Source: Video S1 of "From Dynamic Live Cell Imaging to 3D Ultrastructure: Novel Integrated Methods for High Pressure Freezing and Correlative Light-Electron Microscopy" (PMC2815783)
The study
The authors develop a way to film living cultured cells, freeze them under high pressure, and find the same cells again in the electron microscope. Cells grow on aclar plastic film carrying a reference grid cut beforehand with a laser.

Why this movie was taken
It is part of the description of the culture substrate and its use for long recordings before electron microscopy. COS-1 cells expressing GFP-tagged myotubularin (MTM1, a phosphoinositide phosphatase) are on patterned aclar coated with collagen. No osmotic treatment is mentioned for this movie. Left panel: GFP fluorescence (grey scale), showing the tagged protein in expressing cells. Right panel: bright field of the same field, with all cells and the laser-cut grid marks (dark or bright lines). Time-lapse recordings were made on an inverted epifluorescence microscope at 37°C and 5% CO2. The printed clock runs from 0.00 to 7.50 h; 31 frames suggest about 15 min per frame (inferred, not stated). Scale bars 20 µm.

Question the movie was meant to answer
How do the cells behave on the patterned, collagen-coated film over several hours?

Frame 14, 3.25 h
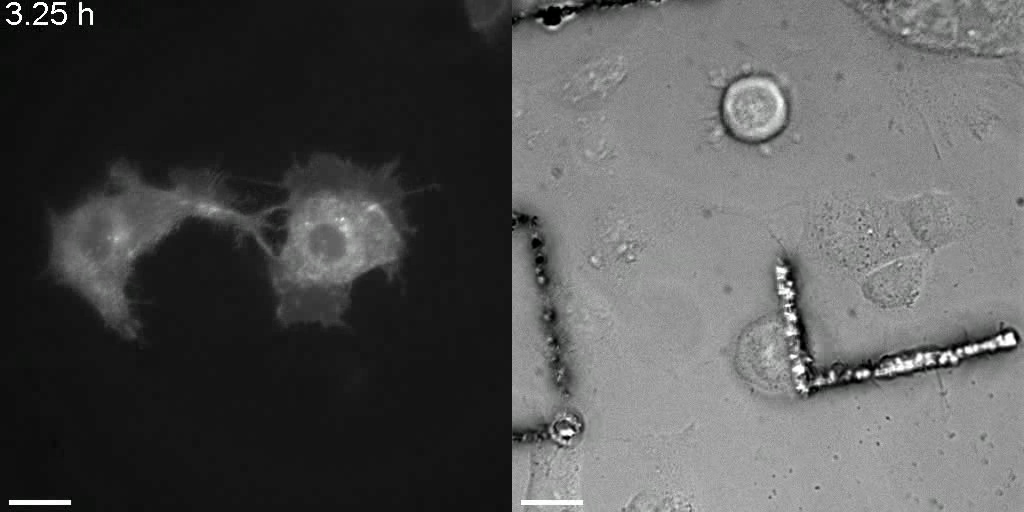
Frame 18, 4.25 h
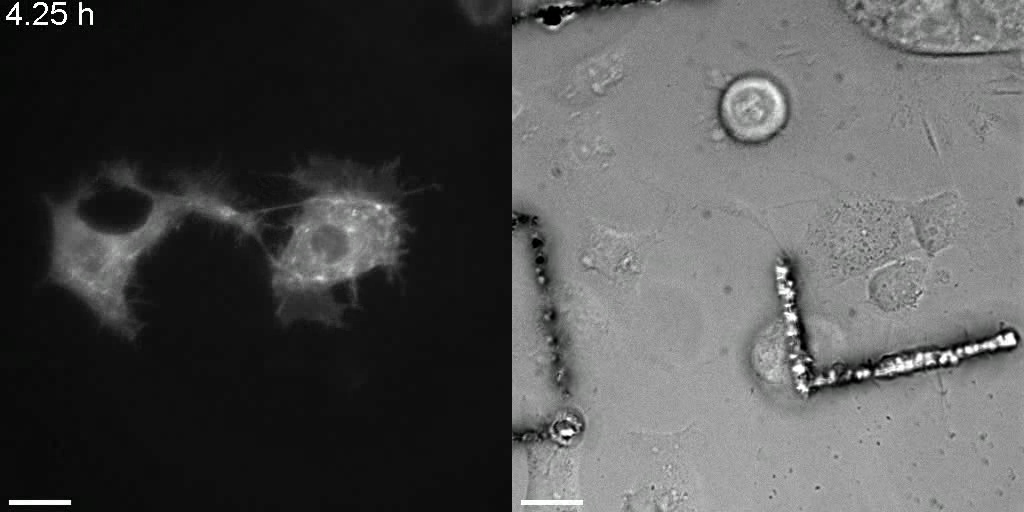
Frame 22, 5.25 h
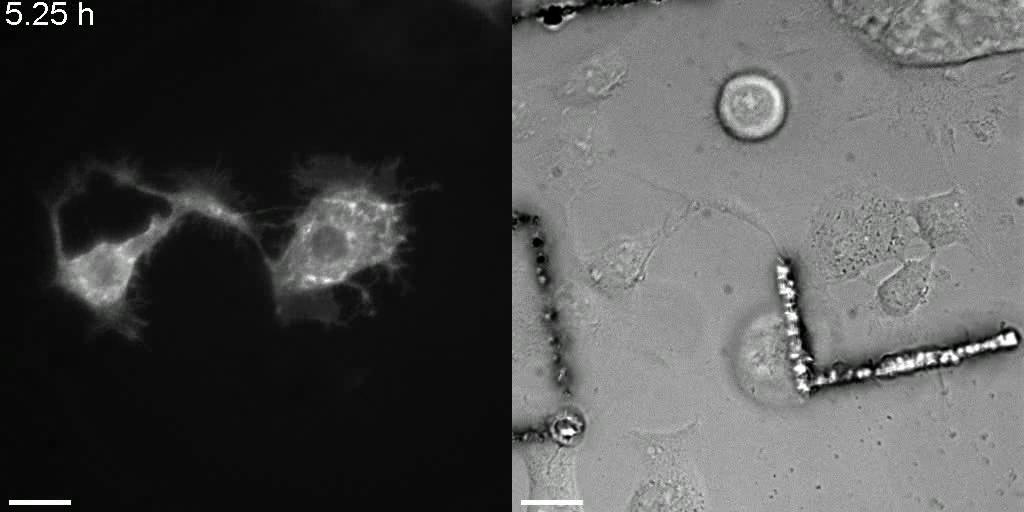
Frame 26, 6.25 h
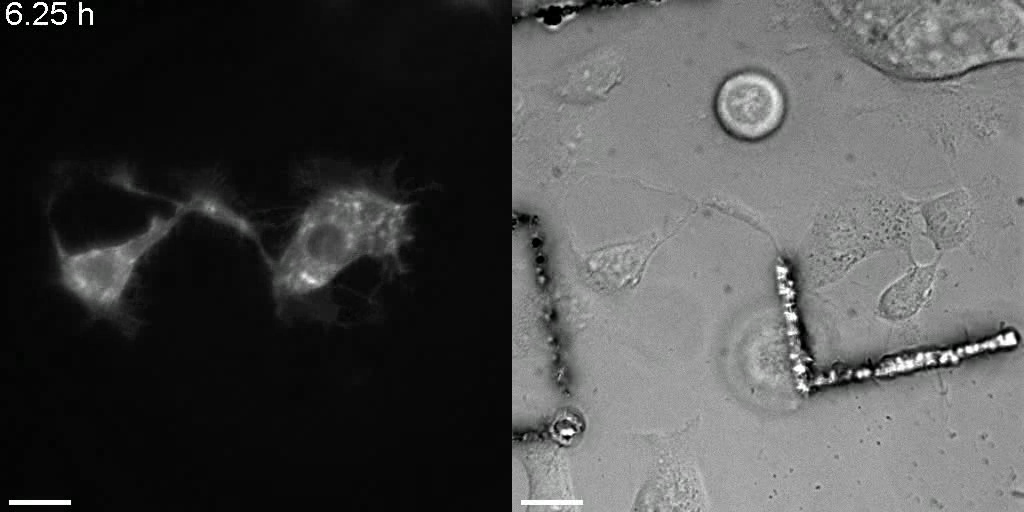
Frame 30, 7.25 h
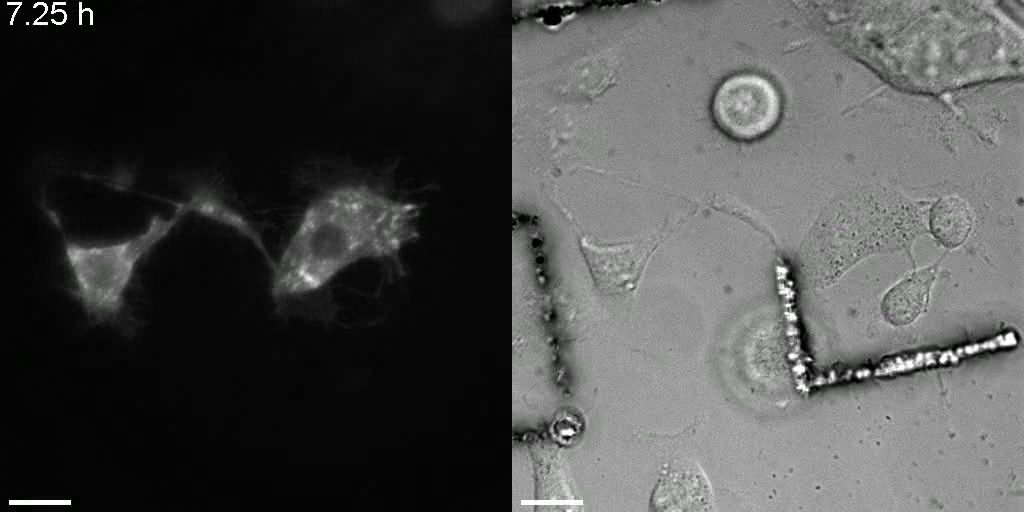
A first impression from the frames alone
Delayed, abrupt opening of a large non-resealing hole through a thinned cell sheet. Seen: a small thin patch appears by about 3.50 h and changes little until 4.00 h. Within one interval it becomes a smooth oval about 24 by 16 µm and the nucleus shifts about 8 µm. Widening then slows to about 36 by 26 µm, and the hole is still open more than 3 h later. The same cell already framed a hole when filming began. Known: transcellular tunnels in toxin-treated endothelial cells open when tension beats rim line tension, usually with relaxed actomyosin and often with resealing. Inference: a quiet phase then a jump suggests a threshold (rim tension or loss of one adhesion). Two holes in one cell suggest a cell-specific weakness, perhaps from excess MTM1 altering integrin or membrane traffic. The background does not predict this.

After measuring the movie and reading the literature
A hole opens in one shrinking cell
In one of two filmed fluorescent monkey cells, a spot near the edge dims for about an hour, then a hole opens there within 15 minutes and stays open for three hours while the cell shrinks; the cause was not tested.

First, the limits: this is one filmed opening, in 1 of 2 GFP-MTM1 cells, sampled every 15 minutes. No force, adhesion, membrane label or control protein was imaged, so cause and mechanism are untested.

The hole itself is real. A gap of about 227 µm2 is present at 4.25 h where only a small dim patch existed 15 minutes before. It reaches about 473 µm2 at 5.25 h and then stays near 390-450 µm2. GFP inside is at background, and the bright-field edge of the cell body moves with it. Drift, brightness scaling and repeated frames do not explain it.

Parts of the first description change. The spot was not quiet: its signal relative to the neighbouring cell fell in every frame from 2.75 h to 45% at 4.00 h. But that starting point was a local peak; at 2.00 h the same window stood at 60%, so only the last two or three frames before opening are dimmer than before. Slow thinning is therefore likely but not firm. The nucleus moved about 2.6 µm in the opening interval, not 8 µm. The earlier 'hole' was already a bay closed by thin arms at the first frame.

The geometry favours a retraction tear, at about 65%. The outer lip barely moved as the inner lip retreated about 50 px (16 µm) in an hour, the cell body moved away, and total GFP did not drop at opening. Against this, the other expressing cell shrank too with no comparable hole seen, the hole widened on both sides sideways, and the inner lip later came back about 14 px. A tunnel nucleated in the thin sheet remains possible at about 20%.

The threshold idea is not supported. Endothelial tunnels open initially at about 1.1 µm2 per second, so ordinary growth would look sudden at this sampling. An MTM1 cause is untested: a cell without visible GFP also rounds up. In Video S2 gaps appear in thin flaps of another GFP-MTM1 cell, but under osmotic shock.

The paper prints the hole in Figure S2B without comment, and its EM shows the other cell. Nearest known are toxin-induced endothelial tunnels, which reseal, and cells broken by contraction against retained attachments. What is left as new is a single persistent hole in a toxin-free, shrinking COS-1 cell.

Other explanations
(1) Tunnel nucleation by contact of upper and lower membranes, then dewetting, as a distinct mechanism: about 20%. For: thin peripheral site, smooth oval, widening on both sides; endothelial tunnels open at the thin periphery. Against: one-sided growth along the nucleus axis, shrinking rather than spreading cell, no resealing in 3.25 h. It could also be the first step of a tear.
(2) Not a through-hole (very thin sheet, vacuole or GFP exclusion): about 7%. For: bright-field texture is weakly discriminating; it was 2.49 in the covered area at f9 against 1.6-2.1 on bare substrate and 1.9-2.3 in the gap. Against: GFP falls to background and the bright-field edge moves with it.
(3) Re-opening of a roofed-over edge notch: about 7%. For: a notch lies beside the spot in f1-f4 and f9-f13. Against: an enclosed dim patch appears inside the sheet.
(4) Display, focus or bleaching artefact: about 1%.
Possible upstream causes, not exclusive of the above. Excess MTM1: untested, about 5-10%; both shrinking green cells express it, but a top cell without visible GFP also rounds up and there is no control. Light or mounting stress: untested, about 30% as contributor; cells with and without GFP round up or retract, but the large upper-right cell spreads into the field.

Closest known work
Nearest: PMC10959525 (opened) and PMC5490010 (opened), toxin-induced tunnels in endothelial cells. Same: micrometre-scale hole in a thin peripheral sheet with a rim. Differs: RhoA-inhibited, relaxed, spread cells; holes up to about 10-20 µm across that reseal. Here the cell is toxin-free and shrinking, and the hole stays open.
PMC4063953 (opened): endothelial cells whose rear fails to detach break apart. Same: attachment against retraction. Differs: bacterial effectors, broken tail rather than enclosed hole.
PMC7842913 (opened): BepC causes contractility, long-lived adhesions and fragmentation in HeLa, HUVEC, HEK293T and MEF. Differs: effector-driven, no enclosed hole in passages read.
PMC2978680 (opened): no comparable hole in passages found.
PMC3639391 (tried): not in the open collection, not used.
MTM1 and adhesion searches listed no paper on such holes; those papers were not opened.
Left as new: one example in a COS-1 cell with no toxin added, persistent rather than resealing.

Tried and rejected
Quiet phase then threshold jump: not supported, and untestable at 15-min sampling. 8 µm nuclear step in one interval: rejected. 'Two holes in one cell': only one opening was filmed. Bright-field template tracking: correlations mostly 0.4-0.6, not used. Fixed-threshold segmentation: failed after f20 and gave inconsistent patch areas before opening (7 µm2 at f15 and 14 at f16 with the 25% threshold, 5 at f17 with the 15% threshold), so no patch growth curve is claimed. Rim-barrier method: no usable enclosed region before f17. Bright-field texture as proof of a through-hole: weak.

